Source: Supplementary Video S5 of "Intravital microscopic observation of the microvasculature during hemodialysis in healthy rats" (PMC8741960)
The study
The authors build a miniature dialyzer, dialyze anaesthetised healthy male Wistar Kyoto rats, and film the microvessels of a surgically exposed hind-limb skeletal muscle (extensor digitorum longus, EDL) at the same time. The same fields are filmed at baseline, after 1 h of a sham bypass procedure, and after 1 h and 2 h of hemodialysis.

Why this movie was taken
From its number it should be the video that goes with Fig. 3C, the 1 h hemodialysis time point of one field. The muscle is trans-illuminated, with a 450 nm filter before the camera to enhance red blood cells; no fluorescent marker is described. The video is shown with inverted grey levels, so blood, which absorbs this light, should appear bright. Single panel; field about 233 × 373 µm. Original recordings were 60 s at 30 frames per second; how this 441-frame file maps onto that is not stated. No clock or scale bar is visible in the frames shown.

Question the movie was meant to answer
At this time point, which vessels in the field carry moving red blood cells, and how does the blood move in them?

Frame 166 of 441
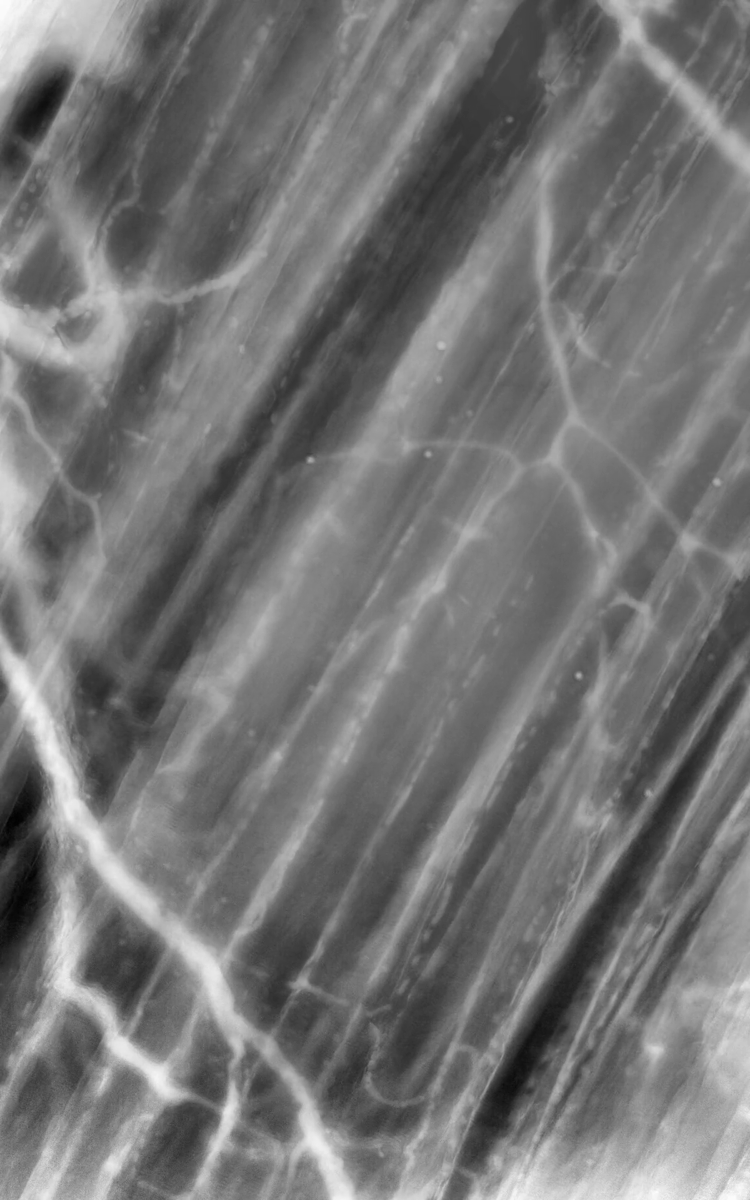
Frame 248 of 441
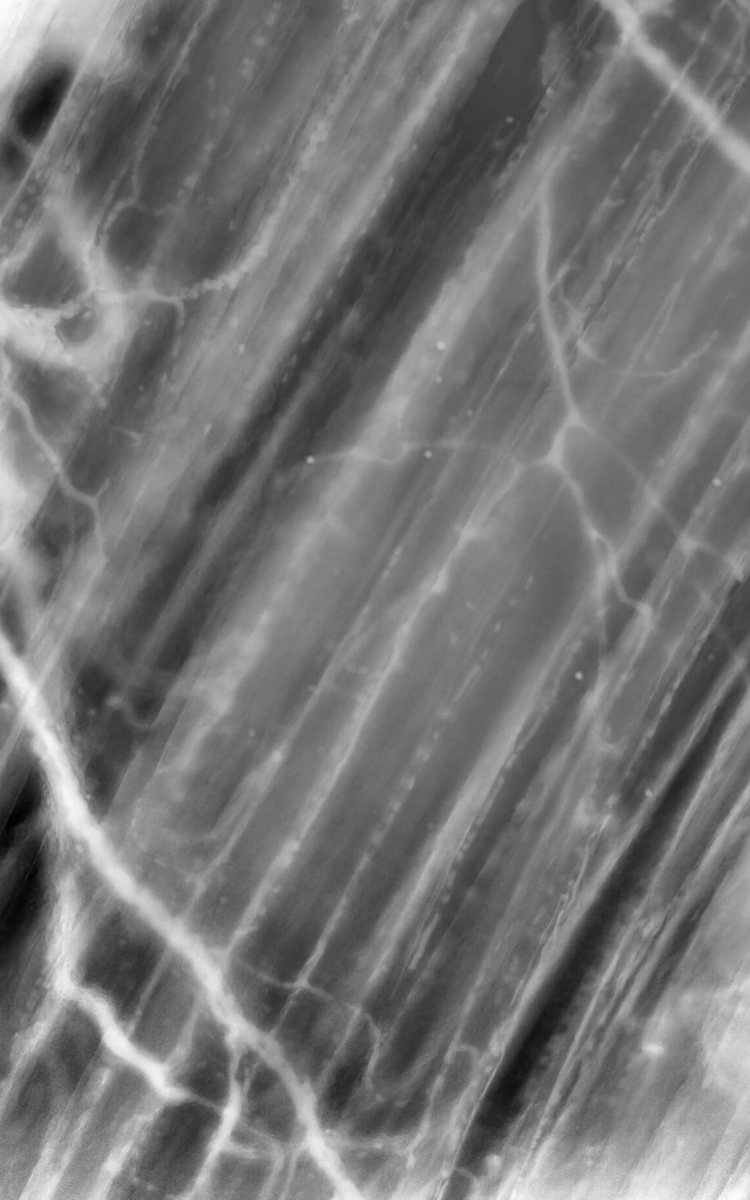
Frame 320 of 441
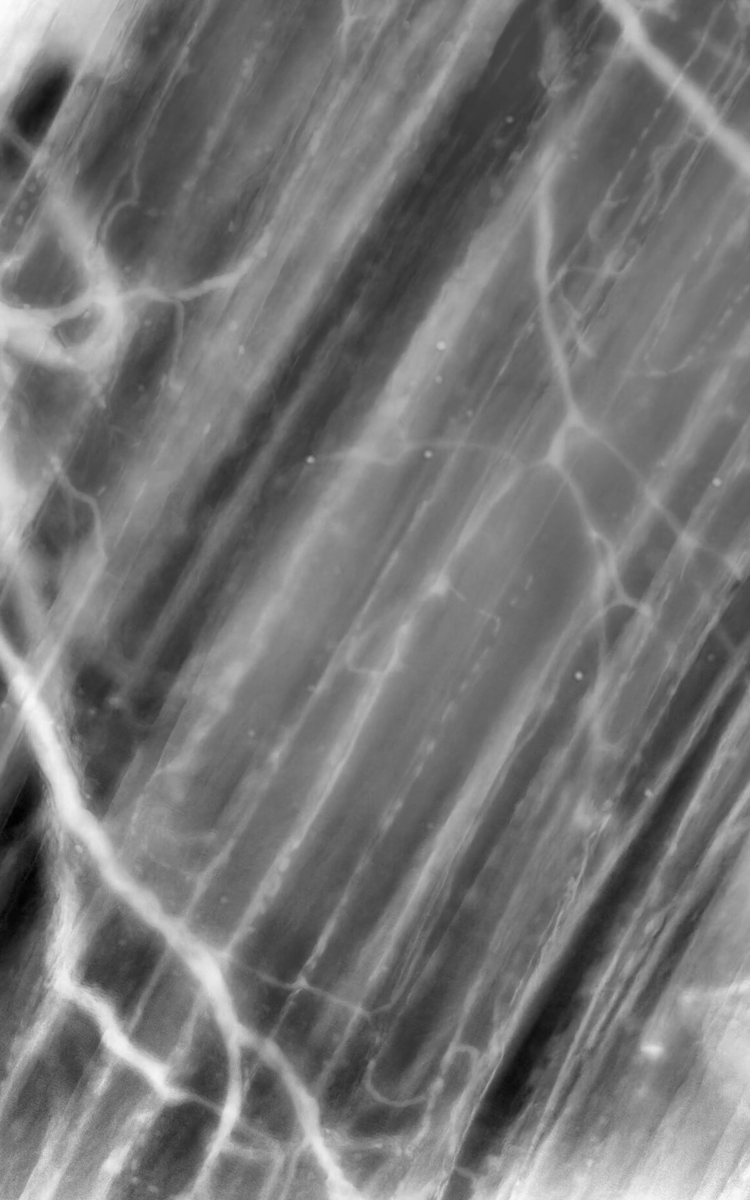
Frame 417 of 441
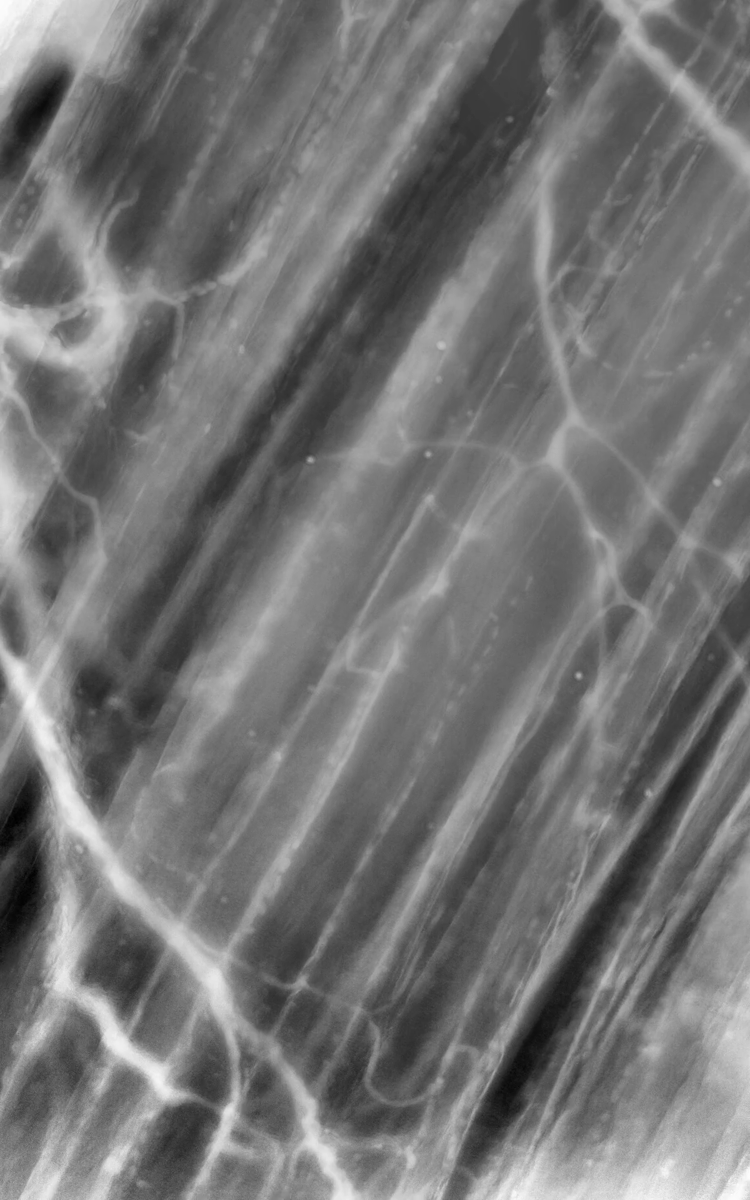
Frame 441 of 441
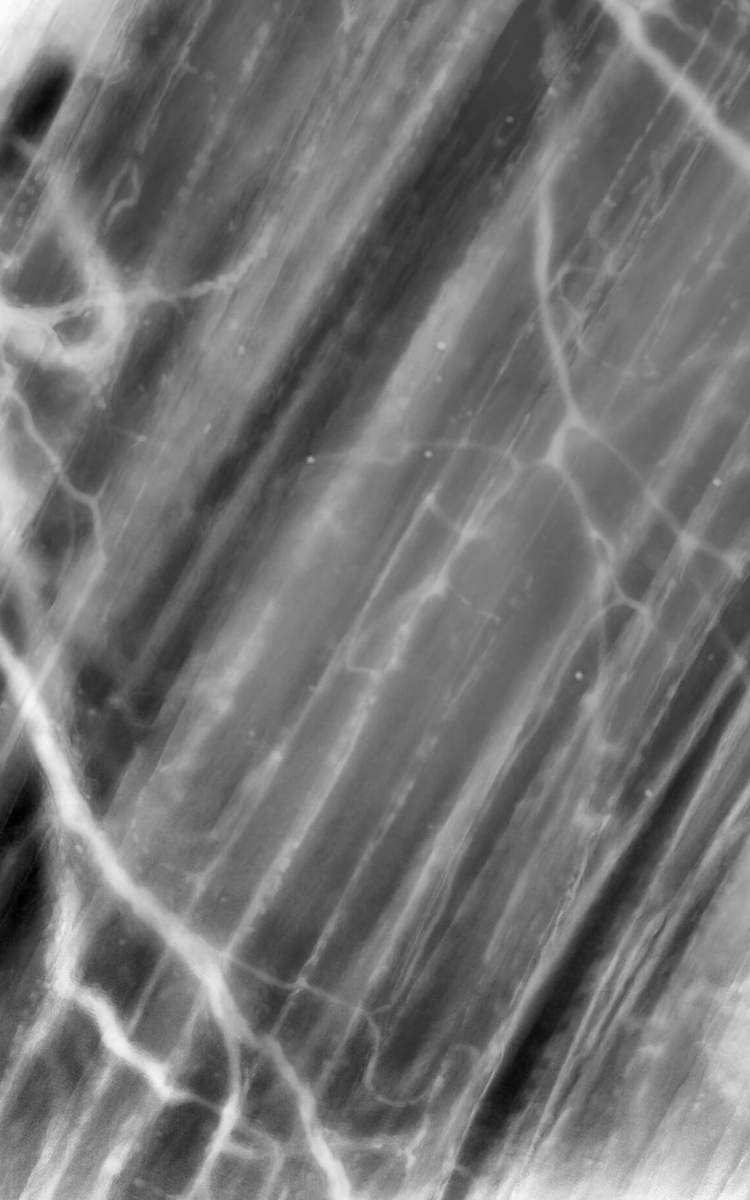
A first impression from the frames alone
The side branch alone stalls twice, each time after a plasma gap, with a clear pocket at its mouth. Seen: near frames 303–313 and again 394–403 the side branch slows sharply for about ten frames and a clear pocket sits at its entrance, while the trunk and the other branches keep flowing; it then releases. Both stalls follow a plasma gap. Established: a white cell in a narrow vessel deforms slowly and tends to have a cell-poor stretch ahead and a red-cell train behind. Inference: a white cell wedges briefly at the same entrance twice. Against a fixed rule, the plain gap at frames 149–155 had no comparable reported stall. A transient shift in flow at the fork is the alternative.

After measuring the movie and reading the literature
Side branch briefly blocked twice at its mouth
In one short film of muscle in a rat on dialysis, a fine side branch of a small artery stopped twice for about five frames with a clear pocket at its mouth while blood kept moving in a neighbouring branch; a squeezing white blood cell is the likely but unproven cause.

Two tests of the white-cell idea are missing or went against it. Nothing is labelled, and no cell outline can be resolved; the clear pocket is not a body of constant length, because it grows and a lone red cell hangs in it. The cause is therefore inferred.

What is seen is firm for two events at one fork in one animal. A thin arteriole divides, and a side branch about 3 um wide leaves to the left and splits again. Its mouth is emptied of red cells for three or more frames only at 304-308 and 395-402 of 441. In the second stall the lower daughter's pattern stands still (0, -1, 0, 0, 1 px/frame) while the upper creeps at 3-5, against 20-39 on either side. The first stall is near-complete for five frames, then slow for about three. A gap advances in the middle branch during both stalls. Flow in the right branch during the stalls is not shown: its frame-to-frame change fell to about half, which may mean slowing or simply unresolved fast flow. There are no repeated frames, and shift is below 0.7 px.

The first reader linked each stall to a plasma gap. More exactly, the main gap passes, and a shorter one behind it sticks. This is well tracked before stall 2, but before stall 1 the short gap is faint and crosses threshold in one frame. Of seven fork arrivals I listed by hand, two stuck; further trunk gaps outside that list also passed. A gap alone is not enough, and my shift test is weak.

A white cell that must deform to enter a channel narrower than itself explains the clear mouth, rounded trunk column, abrupt release and clear stretch downstream. I give it about 0.6. A flow shift at the fork (0.2) and a clump or bubble (0.12) remain open.

None of three other movies shows the same event. The 2 h dialysis clip has one related freeze in a daughter twig that began emptying before the gap came; sham and baseline show no sustained stall. No dialysis effect can be claimed.

The paper's text, Fig. 3 and supplement do not report it. Brief, recurring capillary stalls are established in brain. What remains is a short, clear example in muscle, about 0.2 s if the 34-frame tissue rhythm is breathing.

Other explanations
1. Transient flow or pressure shift at the fork, red cells skimmed past the mouth: 0.2. For: trunk flow varies; right-branch change also fell during both stalls. Against: at about 90-125 the whole tree slows together without this sustained clear mouth; stall 2 starts and ends abruptly.
2. Platelet clump, microthrombus or gas microbubble: 0.12. For: possible with an extracorporeal circuit; the paper mentions microbubbles and clotting in the circuit. Against: release within 5-6 frames, no refractive outline seen. Not excluded.
3. Brief constriction of the mouth: 0.05. Against: on and off within one or two frames. Mouth diameter not measurable when empty of red cells.
4. Artefact: 0.03. Against: no repeated frames, shift below 0.7 px.

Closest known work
Nearest opened: PMC10495839 (passages). Same: brief, local capillary stops, a subset of capillaries stalling repeatedly, neutrophils discussed as a possible cause. Differs: mouse brain, minimum stall 1.75 s. What is left as new: only a sub-second instance at an arteriolar side branch in rat muscle.
PMC12340613 (passages): brief stalls lower local oxygen in mouse cortex; longer sampling.
PMC8962364 (abstract only): leukocyte-endothelial stalling in brain after pericyte loss.
PMC6508667: could not be opened.
PMC8087980, PMC7064932 (abstracts only): rat muscle capillary flow, no plugs mentioned.
Classical intravital work on white cells pausing at capillary entrances is general knowledge; my searches did not find those papers.

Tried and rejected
Clear body of constant length: rejected. Leukocyte outline in contrast-stretched crops: not seen. Movie-wide search for local freezes: its top 25 regions missed the two known stalls, so not used. Motion energy alone: unreliable where flow is too fast to resolve, so pattern shift used; its low values in the right and middle branches are nevertheless reported. Circular-shift test: kept only as weak support because the gap list was incomplete. Trend across S3-S6: not testable, one short clip each. Not run: right-branch pattern shift during the stalls; the call budget was used up.

